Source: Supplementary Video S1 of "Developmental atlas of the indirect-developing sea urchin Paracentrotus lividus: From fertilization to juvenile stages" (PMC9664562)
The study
The authors describe and stage the development of this sea urchin from fertilization to juvenile, using light microscopy of live specimens and, where needed, confocal microscopy of fixed, stained ones.

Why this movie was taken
It accompanies the section on muscle development, complementing fixed specimens labelled for a muscle gene and F-actin. It shows one 4-arm pluteus larva in lateral view (this stage spans about 3 to 10 days after fertilization at 18°C). No experimental treatment is mentioned; larvae at these stages were sometimes immobilized with a drop of paraformaldehyde before mounting, and whether this one was is not stated. Single panel, transmitted light, no fluorescent marker; the exact contrast mode is not given. Printed labels: Es, esophagus; Cs, cardiac sphincter, which lies between esophagus and stomach. The paper describes red-pigmented cells in the larval ectoderm. No clock or scale bar is visible in the first and last frames; frame interval and playback speed are not stated.

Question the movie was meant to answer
What, if anything, do the esophagus and the cardiac sphincter do over time in a larva at this stage?

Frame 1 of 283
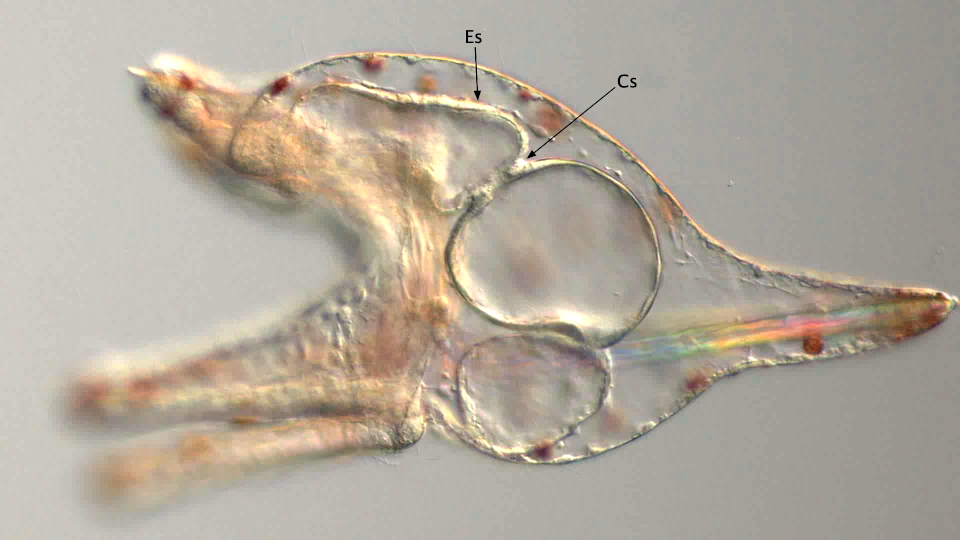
This pluteus feeds through a three-part gut slung in a fluid-filled blastocoel. Food enters the mouth, between the oral hood and the arms, and passes through the esophagus and cardiac sphincter into the stomach, then into the intestine folded beneath it. In sea urchin larvae generally, cilia collect particles and carry them to the mouth, and circumesophageal muscle fibres, derived from the mesoderm of the coelomic pouches, squeeze the esophagus in swallowing waves. The cardiac sphincter normally stays shut to hold food in the stomach and opens briefly to admit a bolus. The movie asks whether these muscles are already working at the four-arm stage, and whether esophagus and sphincter act together.

At this moment the esophagus appears relaxed: its lumen is wide and its wall bows smoothly outward, without a constriction. The cardiac sphincter looks closed, because the esophageal and stomach walls meet in a thick, granular junction with no clear channel through it in this focal plane. The stomach is rounded and thin-walled, and neither it nor the intestine holds an obvious food mass. Skeletal rods stiffen the pointed posterior end, and red pigment cells dot the ectoderm. A single frame cannot show whether the relaxed esophagus is resting between contractions or is inactive.

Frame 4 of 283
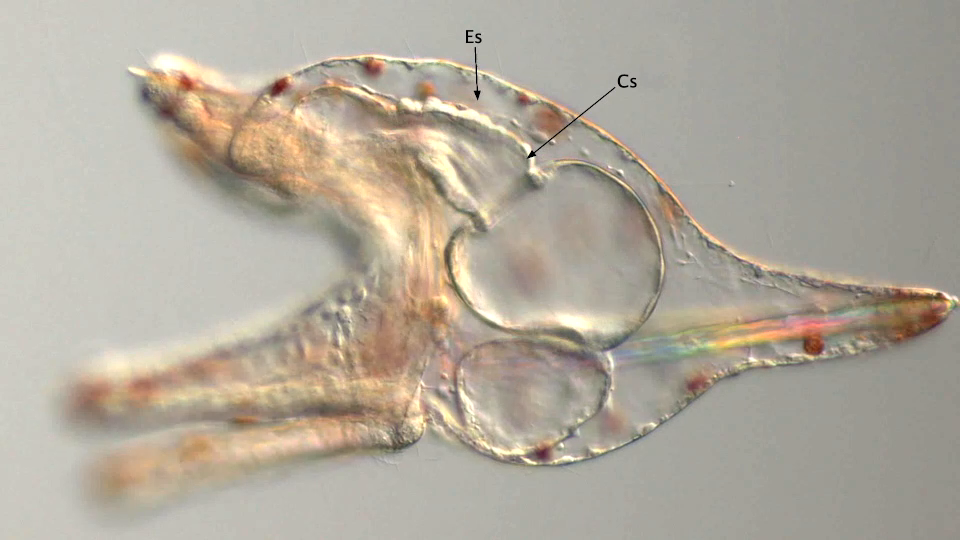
The esophagus contracts and the cardiac sphincter opens, so the swallowing muscles already work at this stage and act together. The contraction starts upstream: the aboral esophageal wall first buckles inward partway along, while the granular junction thins but still spans the passage. By the next frame the rounded sac has become a narrower funnel with thick, wrinkled walls, and the sphincter's two lips have parted and turned toward the stomach, leaving a wide gap between the lumens. A faint line across it is probably the out-of-focus rim. The overlying ectoderm already dips slightly as the gut wall pulls away from it, while the arms and skeletal rods stay in place, so this is not a focus shift or whole-larva movement.

The order fits a wave of circumesophageal muscle shortening that travels toward the stomach. The sphincter may relax actively, or esophageal pressure and pull may force it open; these frames cannot separate the two. The stomach bulges very slightly, perhaps from incoming fluid, but no food bolus is visible.

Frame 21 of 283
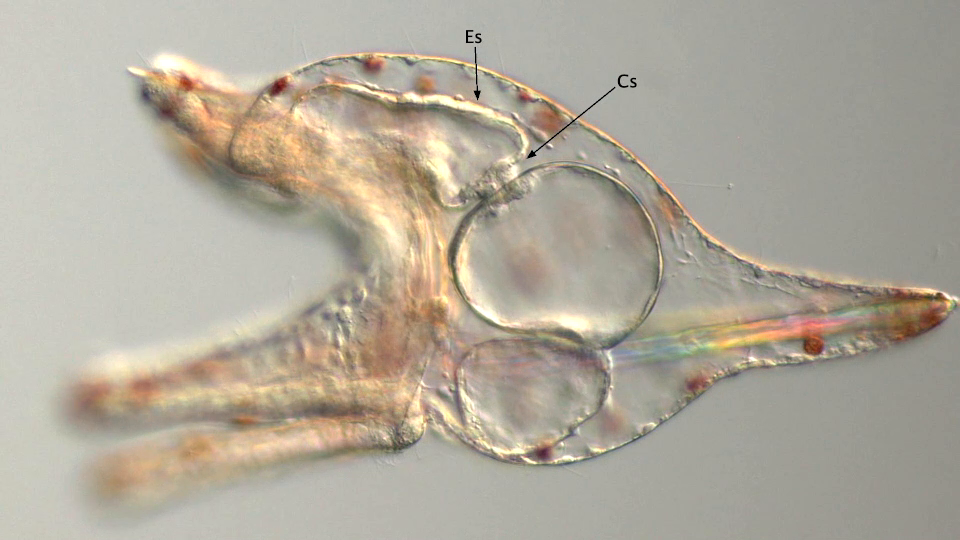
The esophagus finishes its squeeze, then relaxes as the cardiac sphincter closes, completing one swallowing cycle. At the peak, about three frames after the previous one, the esophagus is a narrow, deeply creased tube opening broadly into the stomach. The overlying ectoderm dips further inward; falling blastocoel pressure or mesenchymal tethers probably couple it to the gut.

Recovery is quick at first: the esophagus begins widening while the sphincter is still open, then the two lips come together and the granular junction re-forms within a few frames. The junction goes on gathering into a thicker, lumpier seal with a dark central crease for several more frames, while the esophagus creeps back toward its wide outline. Both are nearly still by the current frame. The esophagus probably refills by elastic recoil of its wall and surrounding matrix. The sphincter has contractile cells of its own, since muscle myosin is expressed in endodermal cells there in another sea urchin [PMC4175510], so it may close by tightening its ring as well as by springing back once the esophageal pull ends. Closure would limit backflow from the stomach, but no food is seen passing.

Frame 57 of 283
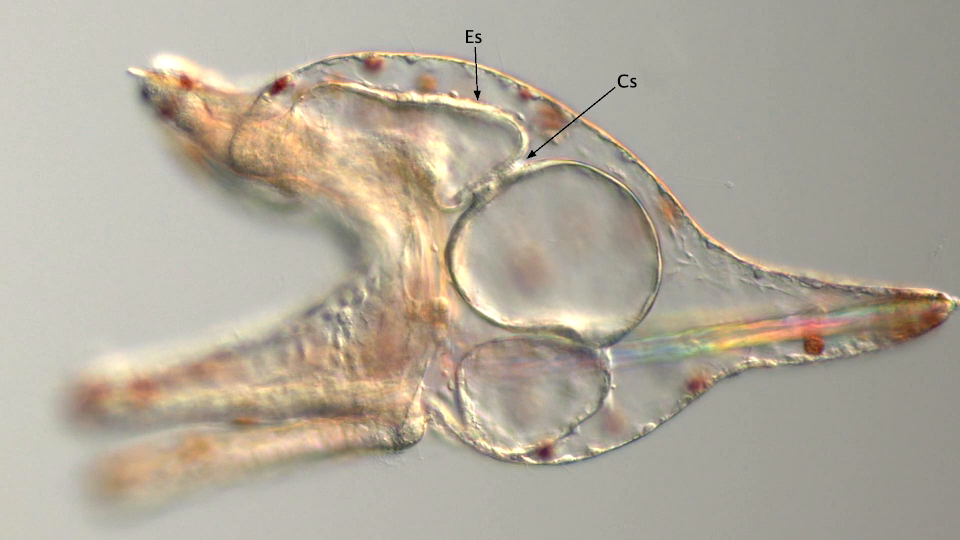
The esophagus stays relaxed and wide while the closed cardiac sphincter slowly settles, so the swallowing cycle has a long recovery phase after its fast squeeze. For about the first 25 frames of the interval, the sphincter's granular lips, which at first bulge into the stomach, gradually shrink and flatten toward the stomach wall, with no channel opening through them. The sphincter cells are probably being drawn back into the epithelial sheet by elastic recoil and wall tension, as any contraction that bunched them together fades. Slow tightening of the ring, or slight tilting of the lips through the focal plane, could look similar. The sphincter is therefore still reshaping while the esophagus rests.

The still thinner, smoother partition at the end of the interval cannot be counted as the end of this recovery. From about frame 49 one view of the larva fades into another: blastocoelar cells beside the gut vanish in one place while others appear elsewhere, instead of moving between. The later view is of the same larva at rest, but an unknown time from the swallow just seen.

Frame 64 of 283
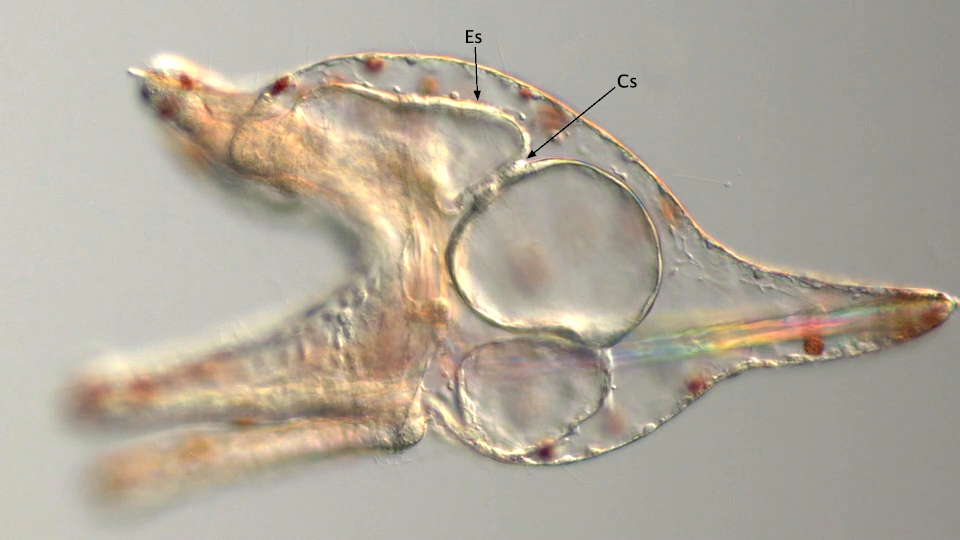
The larva is at rest in a second stretch of recording, with the esophagus wide and its aboral wall smoothly arched, and the cardiac sphincter shut. The fade from the earlier view finishes about two-thirds of the way through this interval. The thin granular partition seen afterward therefore shows a settled sphincter, but not how long it took to settle after the first swallow. It holds its place between the two lumens once the fade is over. The closed state looks stable, probably held by resting tension in the sphincter cells and the elasticity of the gut wall.

Only at the very end does the oral corner of the esophagus, beside the sphincter, look slightly sharper and brighter, and the stomach edge shift by a fraction. This could be the first muscle shortening of another contraction, but the change is too small to separate from a slight tilt through the focal plane. The aboral wall shows no clear inward buckle like the one that began the first contraction, and the sphincter has not opened.

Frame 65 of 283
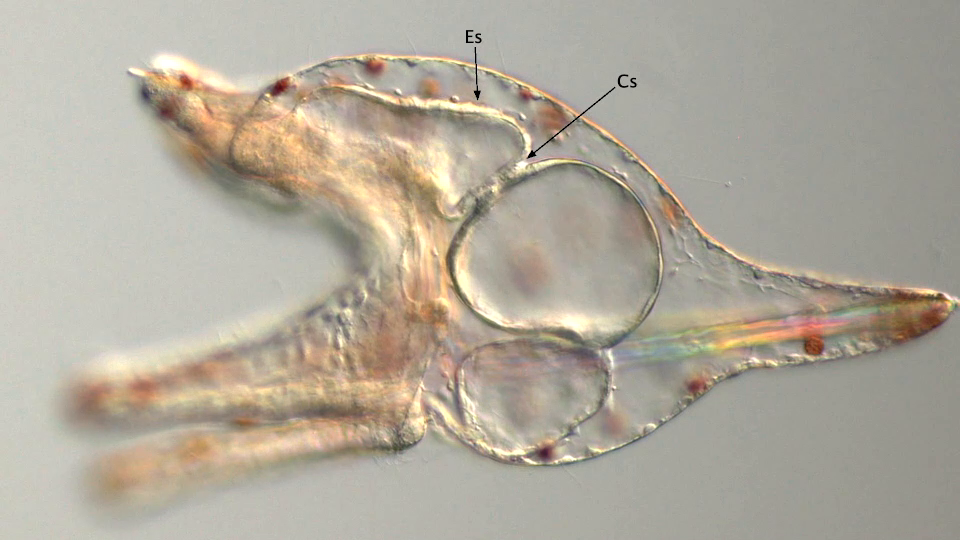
The esophagus appears to be starting a second contraction while the cardiac sphincter is still shut. In this single step the aboral esophageal wall flattens slightly inward just upstream of the sphincter and looks thicker and faintly wrinkled, and the oral corner tucks a little deeper beside the stomach. The stomach shifts very slightly toward the posterior end and the ectoderm above the esophagus begins to dip with the gut wall, whereas the arms and skeletal rods stay put, which argues against whole-larva drift. This makes the sharpening at the oral corner in the last note more likely to have been early muscle shortening than a focal tilt.

The circumesophageal fibres are probably just building tension, which wrinkles the thin epithelium and pushes or pulls on the attached stomach and body wall. The granular partition still spans the passage, so the esophageal wall moves before any visible sphincter opening, as it began to do in the first swallow. The change is small, and whether it becomes a full swallow is not yet visible.

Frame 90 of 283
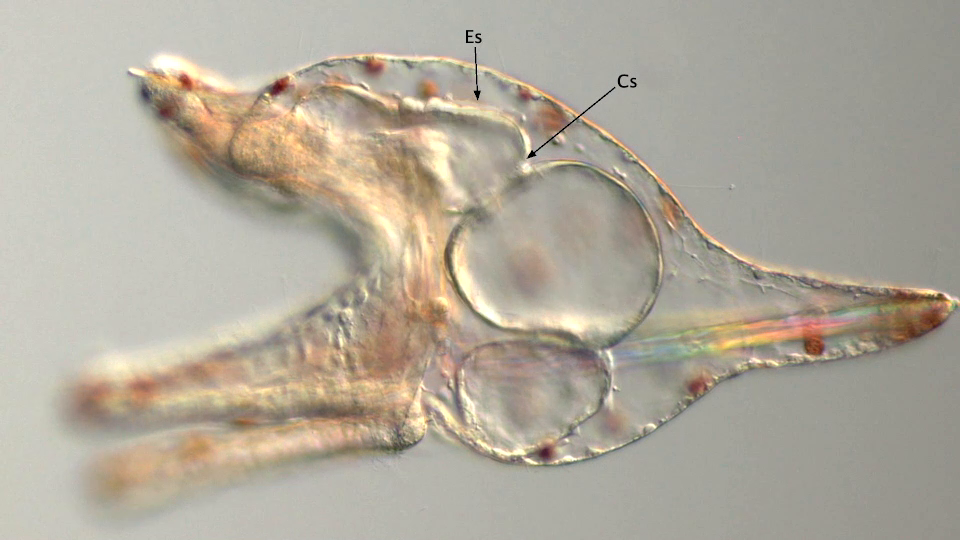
The esophagus now begins a second full swallow, after the movement in the last note proved to be a slow, partial contraction. That contraction built over about six frames and faded over about ten, with the sphincter shut throughout. It pulled the upstream aboral wall in about as far as a swallow does, and the body wall above it sagged, but close to the sphincter the wall moved far less than in the first swallow. The fibres nearest the stomach therefore probably took little part. Both organs then rested almost motionless until a sudden change at the end of the interval.

In the current frame, the aboral esophageal wall is sharply creased partway along, upstream of the sphincter, and the opposite wall has moved inward, narrowing the lumen. The sphincter's granular partition has thinned to a faint, blurred band and is probably starting to open, though no clear gap is visible. The stomach bulges slightly beside it. This repeats the first swallow's opening steps, and it arises in one or two frames rather than six. Probably only a fast contraction that reaches the lower esophagus engages the sphincter, whether through a shared trigger or by mechanical pull.

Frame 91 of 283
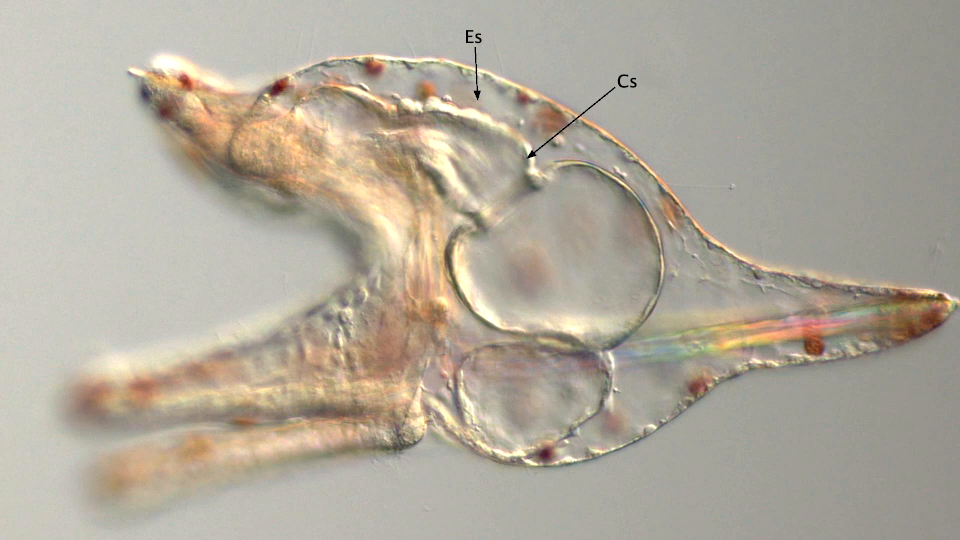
The cardiac sphincter opens as the contraction spreads down the esophagus, so this second event becomes a full swallow like the first. The aboral wall, creased mainly at one site in the last note, is now thick and scalloped along most of its length down to the sphincter. The opposite wall has thickened and drawn inward, turning the esophagus into a tapered funnel. The granular partition has gone, leaving two rounded lips with a wide gap between them. The faint straight line across the gap is probably an out-of-focus part of the rim.

The scallops are probably epithelium puckering between shortened circumesophageal fibres. Esophageal narrowing again precedes a clear gap, which fits a descending wave that pulls or pushes the lips apart, or a shared signal that relaxes the sphincter slightly later. The stomach keeps nearly the same outline, and no bolus is visible, so opening does not seem to require a visible food mass.

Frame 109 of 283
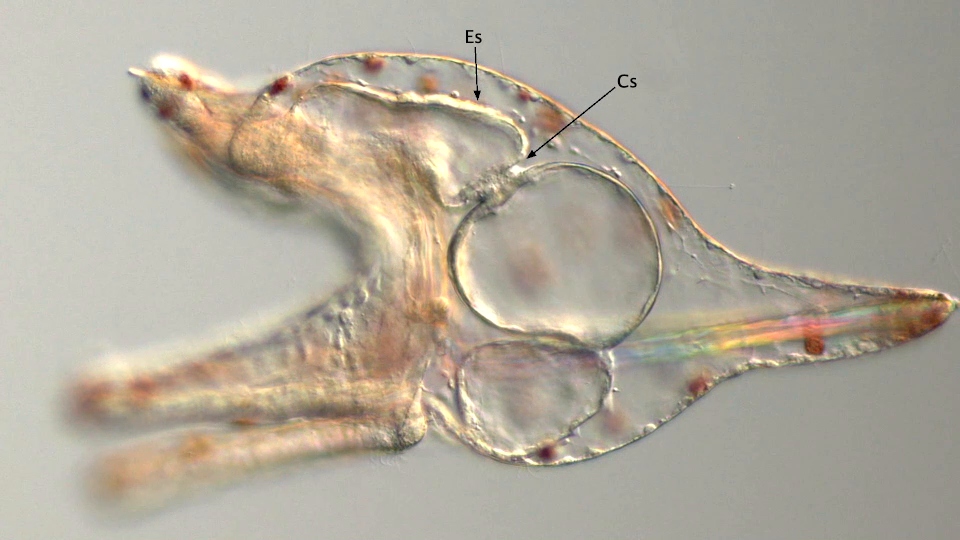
The esophagus reaches peak contraction, then relaxes as the cardiac sphincter closes, so the second swallow follows the same sequence as the first. The wall upstream, creased first, is already moving back when the wall beside the sphincter is pulled furthest in, about three frames later, which is direct support for a wave descending toward the stomach. At the peak, the lumen is a narrow funnel opening broadly into the stomach. Its lining is thrown into pleats running along the tube, as expected when circumferential fibres shorten around an epithelium that cannot shrink to match. The overlying ectoderm again flattens inward and then recovers, supporting mechanical coupling through the blastocoel.

Relaxation begins in the esophagus: its wall bows outward and the pleats fade while the lips are still apart, with only a faint band between them. The granular partition then re-forms over a few frames, its lips bulging slightly into the stomach as after the first closure. Such repeatability suggests a coordinated motor programme, or a fixed mechanical linkage, rather than independent twitches.

A tiny speck shows for a few frames inside the stomach outline, just beneath the sphincter as it closes. It may be a particle carried in by the swallow, but it was not seen crossing and its depth is unknown.

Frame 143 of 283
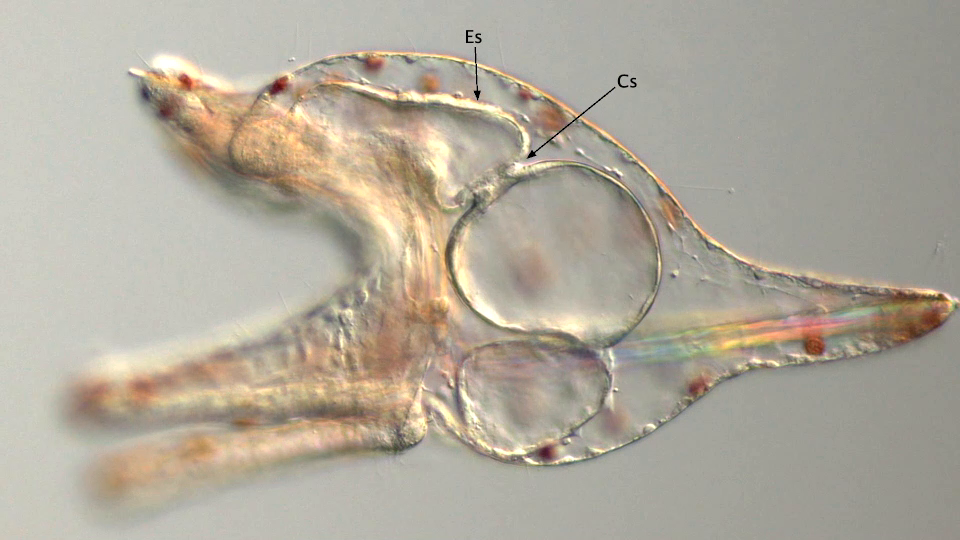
The larva enters the slow recovery phase of its second swallow: the esophagus rests while the closed cardiac sphincter begins to settle back into the gut wall. The sphincter's granular lips, still bulging into the stomach at first, flatten gradually, mostly in the first half of the interval. They end closer to the line of the stomach wall, whose edge beside the sphincter rounds out very slightly, but the partition is still thicker and more granular than it was before this swallow, so recovery is incomplete. The esophagus stays wide, with no visible new crease.

Slow flattening also followed the first swallow, which makes focal tilt a less likely explanation. Cells bunched together during closure are probably spreading back as contraction fades and the stretched epithelium recoils, though a slow tightening of the ring remains possible. The seal persists throughout, so reshaping does not require reopening.

A tiny speck appears over the stomach and shifts slightly midway. It may be a particle carried by ciliary currents, but its depth is uncertain and it was not seen passing the sphincter.

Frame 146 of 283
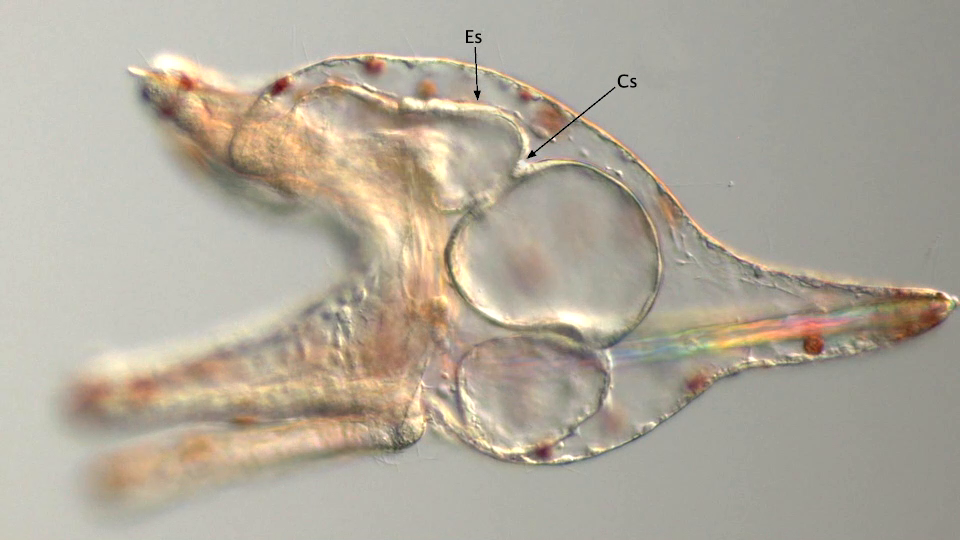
The larva is back at the start of its first swallow, because the recording jumps to its own opening frames; this is not a third swallow. Between frames 143 and 144 the gut, arms and skeletal rods all change position at once, far more than they do while the larva rests, and the new pose is that of the first frame.

The replay gives a second, sharper look at how the swallow begins. The granular partition thins and its material draws toward the two lips while the aboral esophageal wall is only starting to thicken. In the current frame that wall kinks partway along, upstream of the sphincter, and a faint band still bridges the lips. The first yielding of the sphincter and the first shortening of the esophagus are therefore nearly simultaneous at this sampling. That would suit a shared signal that relaxes the sphincter while launching the muscle wave, although fibres outside the focal plane could already be pulling.

The thicker fold where the stomach borders the intestine arrives with the jump. It is not a contraction happening here.

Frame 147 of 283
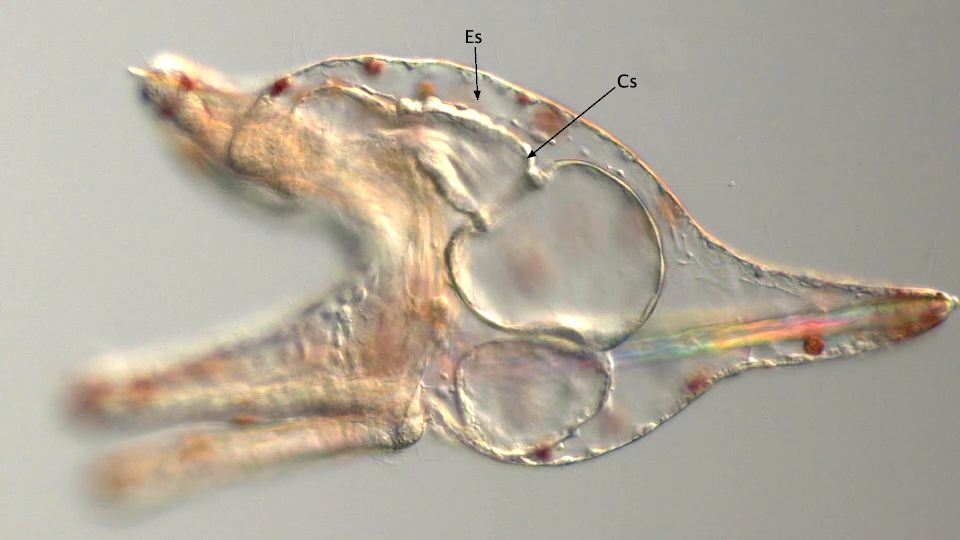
The cardiac sphincter opens fully as the esophagus contracts along its length, which is the opening of the first swallow shown a second time rather than a further event. In this single step, the sphincter's granular band separates into two thick lips turned into the stomach, leaving a wide gap crossed only by a faint line, probably the out-of-focus rim. The aboral esophageal wall flattens into a scalloped sheet, while the rounded oral corner is pulled up into a thick, straight wall, making a funnel. Faint pleats run along the tube, as expected if circumferential fibres are shortening around it.

Although the partition began to thin early, the wide gap appears only with strong esophageal shortening. Opening may therefore have two parts: the sphincter relaxes, then esophageal pull or pressure spreads its lips. The stomach bulges slightly toward the posterior end, perhaps from fluid pushed in, but no bolus is visible.

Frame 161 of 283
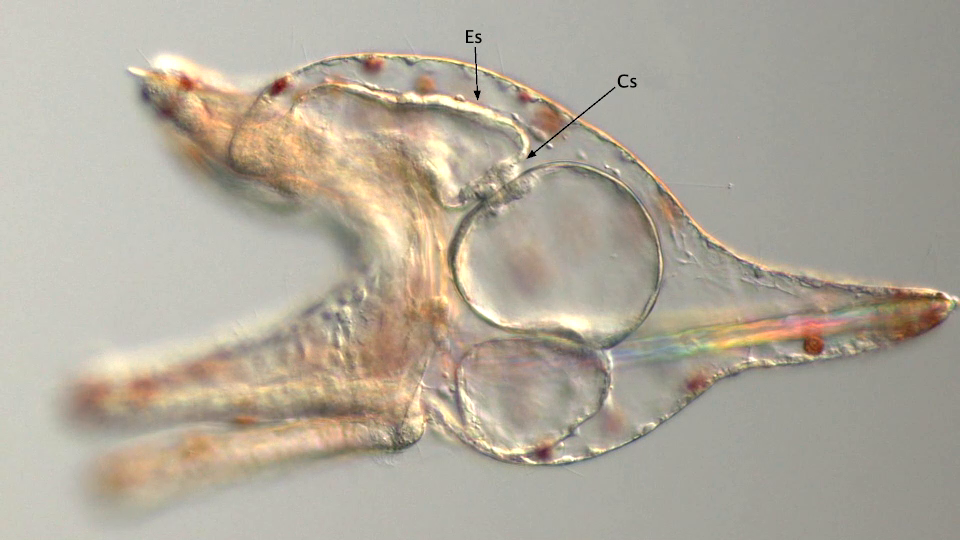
The esophagus finishes the replayed first squeeze and relaxes while the cardiac sphincter closes. The identity with the earlier passage extends to specks drifting in the surrounding water, which retrace the same positions 143 frames later, so this closure adds no new swallow to the count.

Seen again, the sequence is clear. At the peak, the aboral wall is pulled nearly straight, the pleats are deepest and the lips stand widely apart; the overlying ectoderm flattens inward, then recovers. The esophageal wall bows outward and its pleats fade while the gap is still bridged only by a faint band, and the granular partition then re-forms quickly. Over the rest of the interval, the esophagus changes little while the partition gathers into a thicker, lumpier seal with a dark central crease. Sphincter cells are probably being bunched together by ring contraction or elastic recoil, so closing the passage and tightening the seal look like two steps. No bolus is seen passing.

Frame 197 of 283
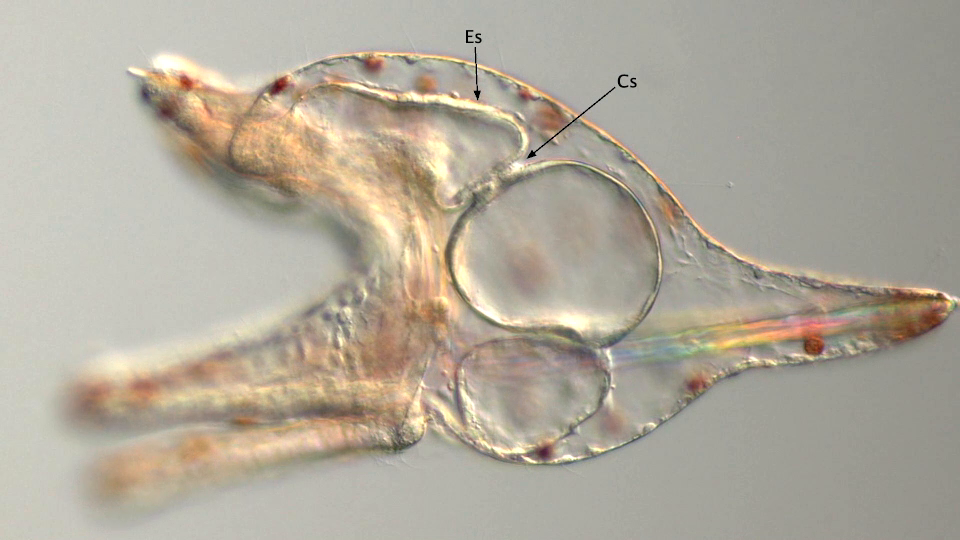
The larva passes again through the slow recovery of its first swallow: the esophagus rests, wide and without a new crease, while the lumpy granular lips of the closed cardiac sphincter lose most of their bulge into the stomach. No channel opens. Because this is the same footage as before, it does not make slow flattening more reproducible; that still rests on the recoveries after the two separate swallows. The cause is probably fading sphincter contraction, with elastic tension in the stomach wall drawing the crowded cells back into the sheet.

Toward the end of the interval the view begins fading once more into the separate stretch in which the larva is at rest. The last thinning of the partition belongs to that transition and not to the sphincter. The stomach's fold beside the intestine persists through the sphincter's flattening, so it does not follow the sphincter's cycle; no material is seen passing there.

